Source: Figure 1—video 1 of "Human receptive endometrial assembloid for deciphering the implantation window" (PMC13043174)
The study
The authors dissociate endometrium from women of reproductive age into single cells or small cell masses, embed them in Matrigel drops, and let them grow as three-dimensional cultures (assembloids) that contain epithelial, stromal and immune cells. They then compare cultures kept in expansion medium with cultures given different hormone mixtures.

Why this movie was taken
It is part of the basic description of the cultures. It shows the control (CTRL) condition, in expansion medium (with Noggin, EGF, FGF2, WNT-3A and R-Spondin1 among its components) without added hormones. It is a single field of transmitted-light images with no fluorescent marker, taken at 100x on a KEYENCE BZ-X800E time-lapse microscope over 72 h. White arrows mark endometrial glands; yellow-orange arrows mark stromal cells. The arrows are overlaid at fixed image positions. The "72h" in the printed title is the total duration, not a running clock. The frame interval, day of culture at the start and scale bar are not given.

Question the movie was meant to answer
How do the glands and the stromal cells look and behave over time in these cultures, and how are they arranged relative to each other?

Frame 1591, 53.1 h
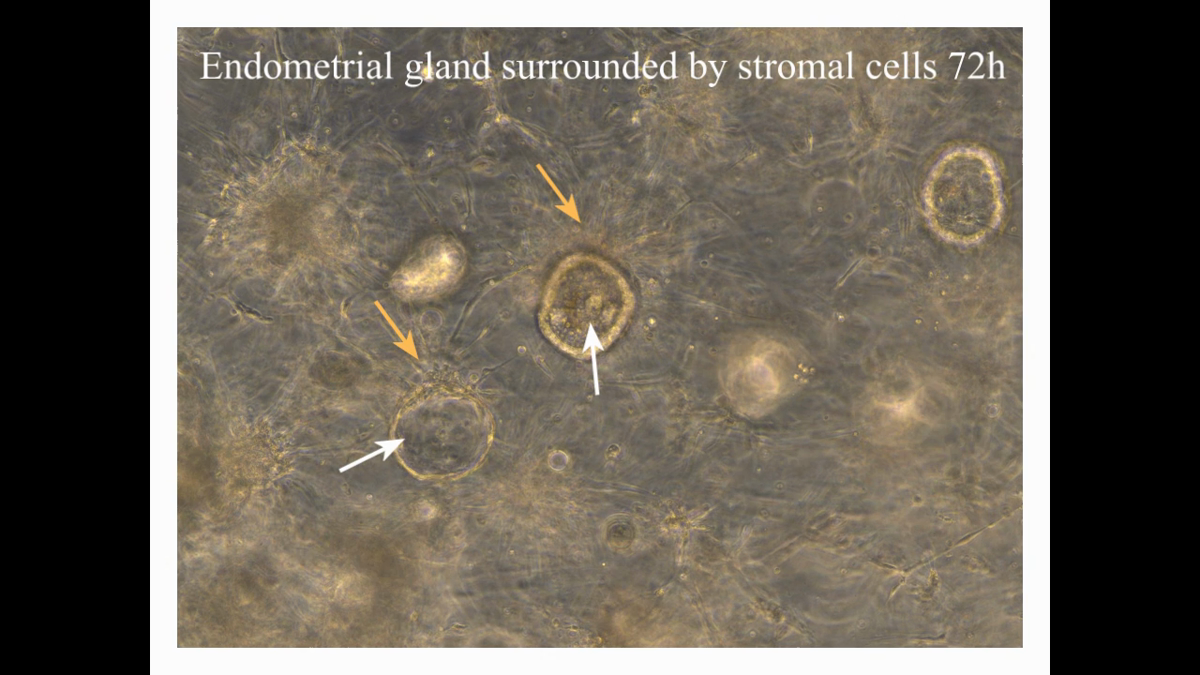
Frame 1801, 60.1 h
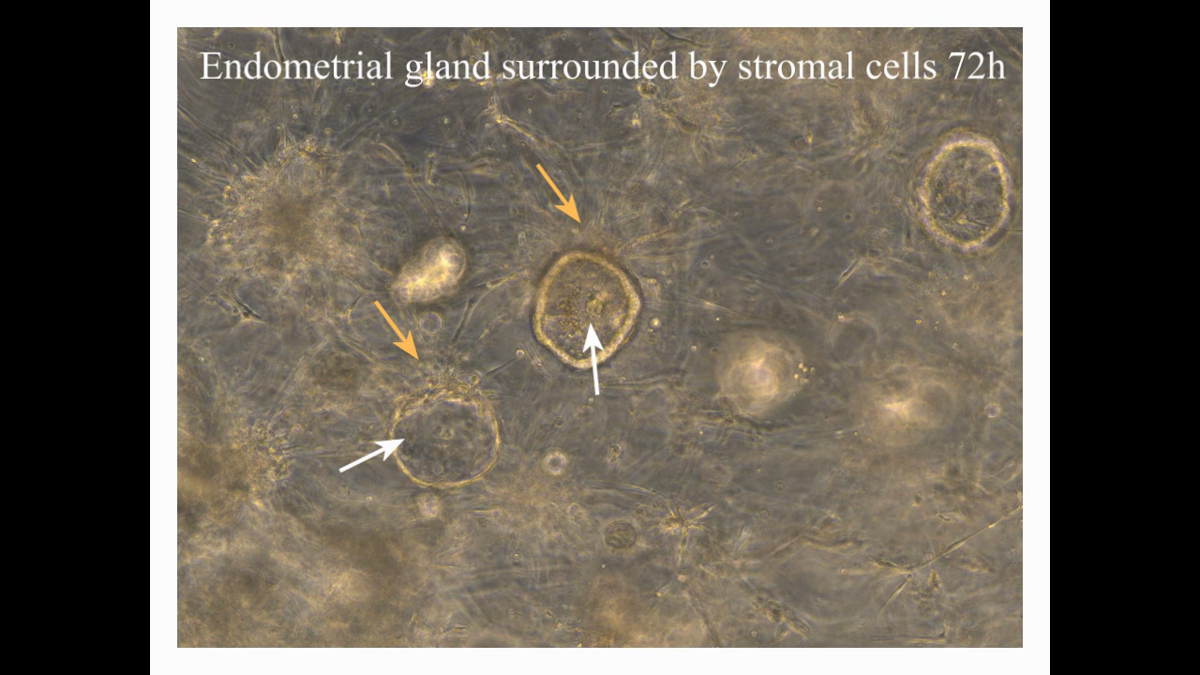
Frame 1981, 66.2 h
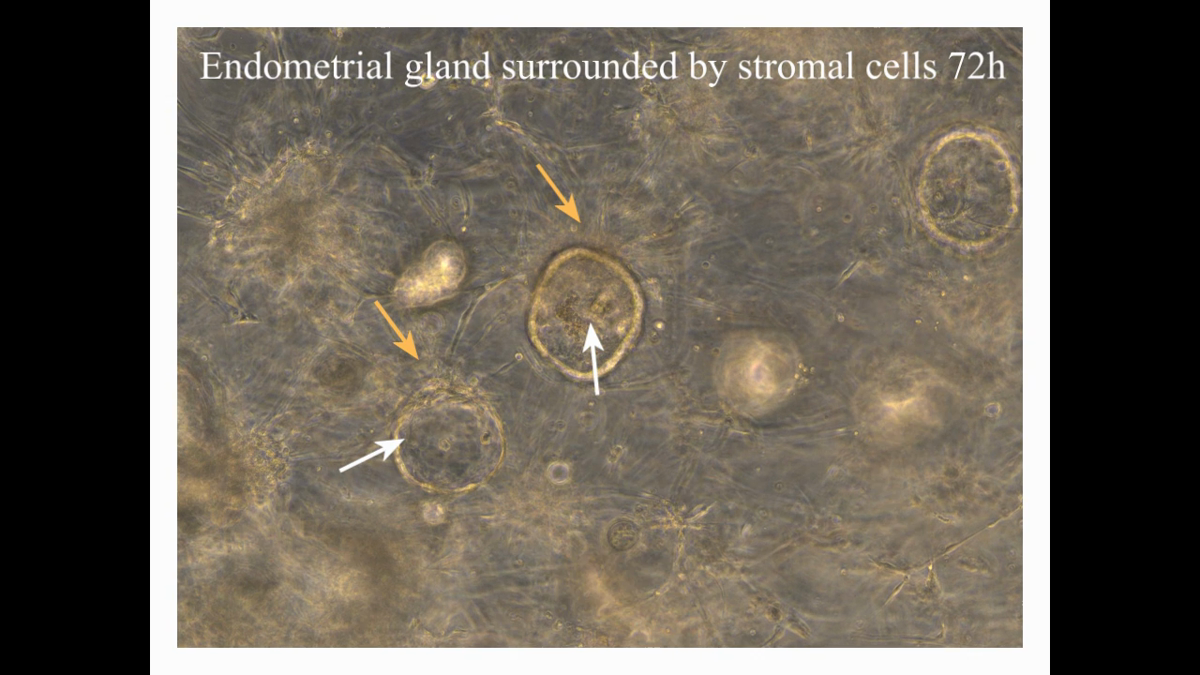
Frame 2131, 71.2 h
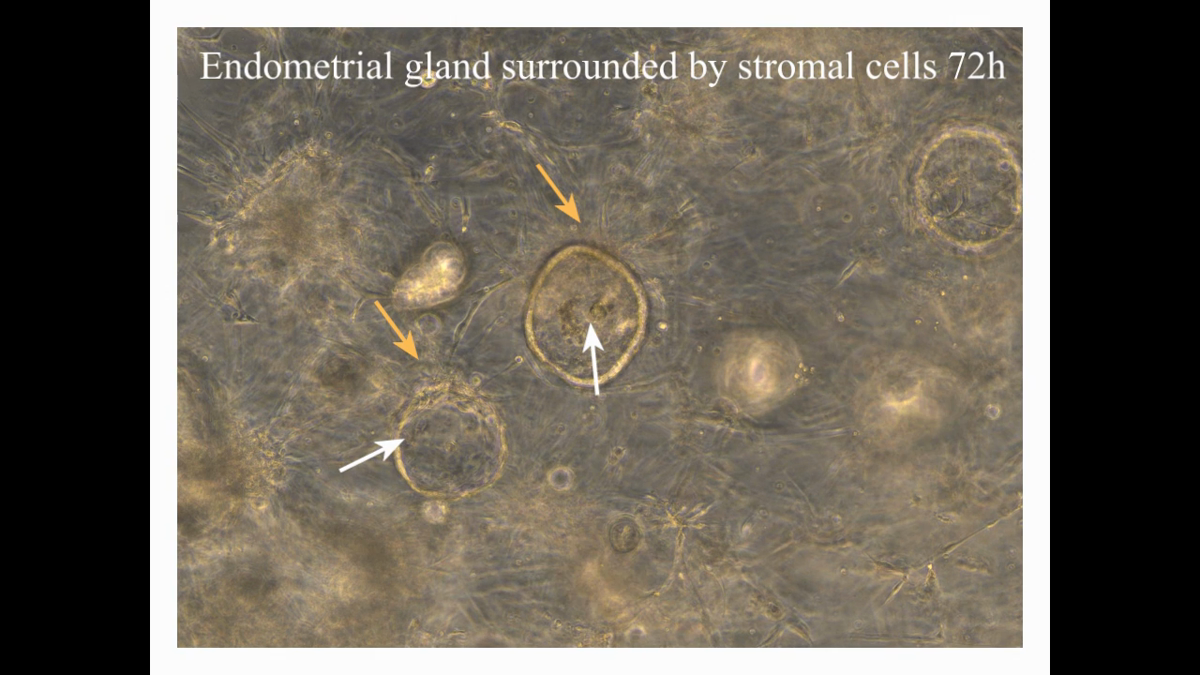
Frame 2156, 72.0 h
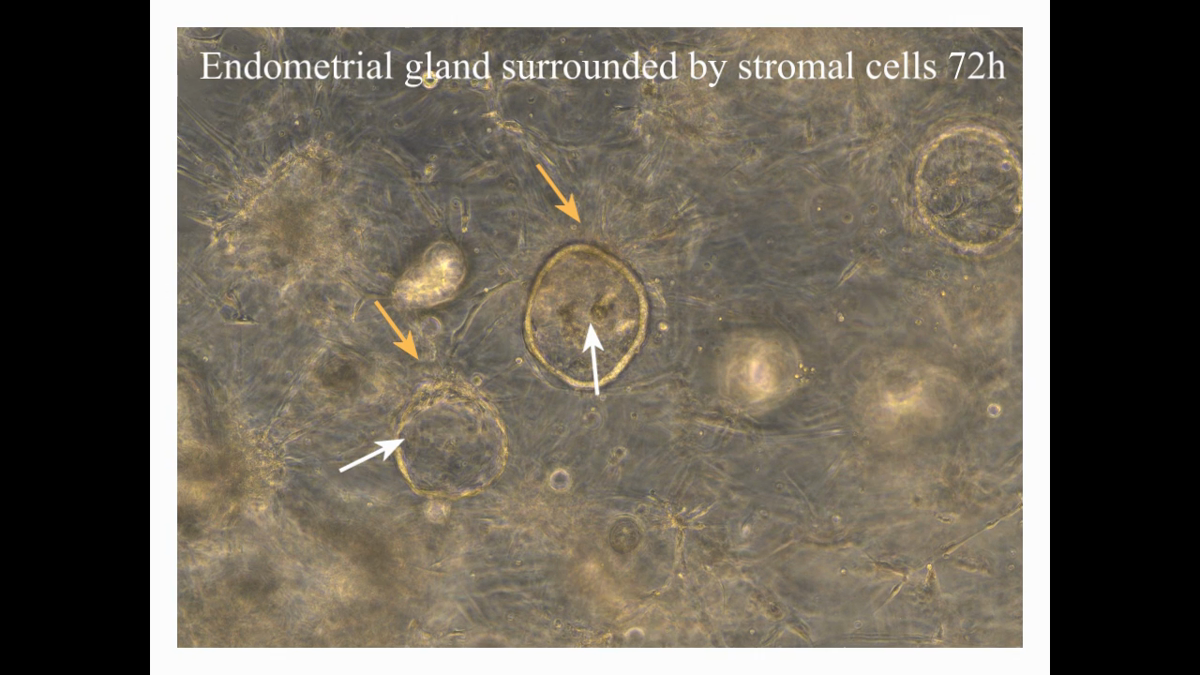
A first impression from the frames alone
A dark inward fold or detached flap appears in the gland wall as growth stalls. Frames: at about 60 h the lumen edge on this flank is smooth. At about 62 h a dark crescent lies just inside the wall, and darker remnants stay there to about 68 h. Gland diameter rises only 2-3% from 60 to 66 h after days of growth. Known: fluid-filled epithelial cysts, for example early embryos and intestinal organoids, can lose pressure through brief junctional leaks, and slack walls buckle. Inference: the crescent may mark a local failure or buckling of the epithelium, or a sheet of cells extruded into the lumen, that ends inflation without collapse. The notes describe only a wavy flank at 71 h, so this would place the change about ten hours earlier.

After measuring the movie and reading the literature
A cell-sized shadow crosses a growing gland
In one of 72 roughly hourly pictures a dark, cell-sized crescent appears inside the outline of one cultured womb-lining gland while its wall stays whole and the gland keeps growing more slowly, so it is more likely a passing cell or debris than a buckling wall, though no stain or depth scan exists to prove that.

The gland begins as a small thick-walled ball and swells into a thin-walled cyst. The first reader saw a dark crescent inside its right wall near 62 h and proposed that the wall had buckled or shed a flap, ending inflation. Depth and identity cannot be tested: there is no z-stack, marker or leak dye.

The crescent is real but is one event. The film holds 72 roughly hourly pictures, each shown about 30 times, and the crescent occupies one, raw 61. It is 25 x 7 px and has the lowest dark score of 36 lumen images and of 25 outside discs; by area three other lumen images and one disc exceed it. Drift and sharpness do not explain it. A second dark body appears by eye on the opposite flank in the same picture.

The in-plane wall is not folded. Its radius on that side goes 51.75, 53.0, 53.6 px through raw 60-62, and its width stays near 5 px. Artificial dents of 3 px and more were detected by the same measure. Against this, radius scatter is raised in the crescent picture, as it was at raw 57-58, and a fold in the top or bottom of the gland would escape the test.

The growth claim is half right. Diameter rises 2.1% over raw 60-66, and the slope drops from 0.95 to 0.35 px/h, more steeply than the earlier gradual slowing. There is a 1.4 px dip at raw 64-65. Yet growth continues, to 109.6 px; a second tracker, itself uneven, gives 0.45 then 0.82 px/h. The neighbouring central gland did not slow, so a culture-wide cause is not favoured. What caused the slowing is untested.

I favour a cell-sized body: a stromal or immune cell on the gland surface, or a dead cell in the lumen. Other transients occur in this lumen (raw 45, 48, 50-51). Measured alike, the marked gland of control video 3 has transients nearly as strong, including a round body near its wall, while that of video 4 has none; neither gland shows a crescent. The source paper's Figure 2 shows vimentin-positive cells on gland surfaces and immune cells beside them. Its examined passages and figures do not mention the event.

The nearest paper opened, PMC7903752, reports luminal dead cells and collapsing organoids; here nothing collapses. What remains new is one unlabelled example in endometrial culture, of unknown identity. It scores low.

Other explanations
1. Fold or buckled wall after a leak (about 10%). For: parallel crescent, slower growth (0.95 to 0.35 px/h), neighbour not slowed (1.70 then 1.89 px/h), 1.4 px dip at raw 64-65. Against: in-plane wall undented at raw 61 in the one case, no diameter fall at raw 60-62 (103.2, 103.7, 103.9), growth continues. A fold out of the focal plane or a small leak is not excluded.
2. Sheet of epithelium shed into the lumen (about 10%). For: spots stay near the flank; wall peak falls from 48 (raw 60) to 25 (raw 65). Against: no gap; wall width does not fall (4.9 to 6.0 px); peak was also low (25-30) in raw 56-59, before the crescent.
3. Imaging artefact (about 2%). Against: sharpness flat, shifts at most 0.2 px at raw 60-62, not at a video keyframe.
Cause of the slowing: gradual deceleration from 2.18 px/h (30-36) to 1.34 (36-42) and 1.11 (42-48), gland movement, and a double upper wall may explain it; but the drop to 0.35 is steeper than that trend, so it remains unexplained.

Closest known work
PMC7903752 (opened in passages) is nearest: live pancreas and cholangiocarcinoma organoids with probably dead cells in the lumen, size oscillations with sudden collapse, assumed rupture at critical pressure, and rupturing duct-like structures inside lumens. Same: luminal bodies, uneven inflation. Differs: other tissues, 3D markers, collapse to about initial size, not seen here. Left as new: only one unlabelled example in an endometrial assembloid, of unknown identity.
Abstracts only: PMC9079111 (extruded dead cells in intestinal organoid lumens); PMC12807866 (permeability lowers lumen pressure); PMC8523170 and PMC12955949 (endometrial assembloids with stroma; no such event in the opening shown).

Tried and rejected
First dark-spot detector was captured by the arrow's halo and the inner upper wall; replaced. First contour of the central gland failed; the second keeps a bump at upper left, so only its trend is used. The second tracker of the small gland is uneven (0.48, 1.78, 0.45, 0.82 px/h in successive windows), so growth rates are rough. By-eye reading that videos 3 and 4 lack similar transients was corrected by measurement: video 3 has them. Fixed-centre radii shift with gland movement and are not diameters. The top-right gland meets the image edge.

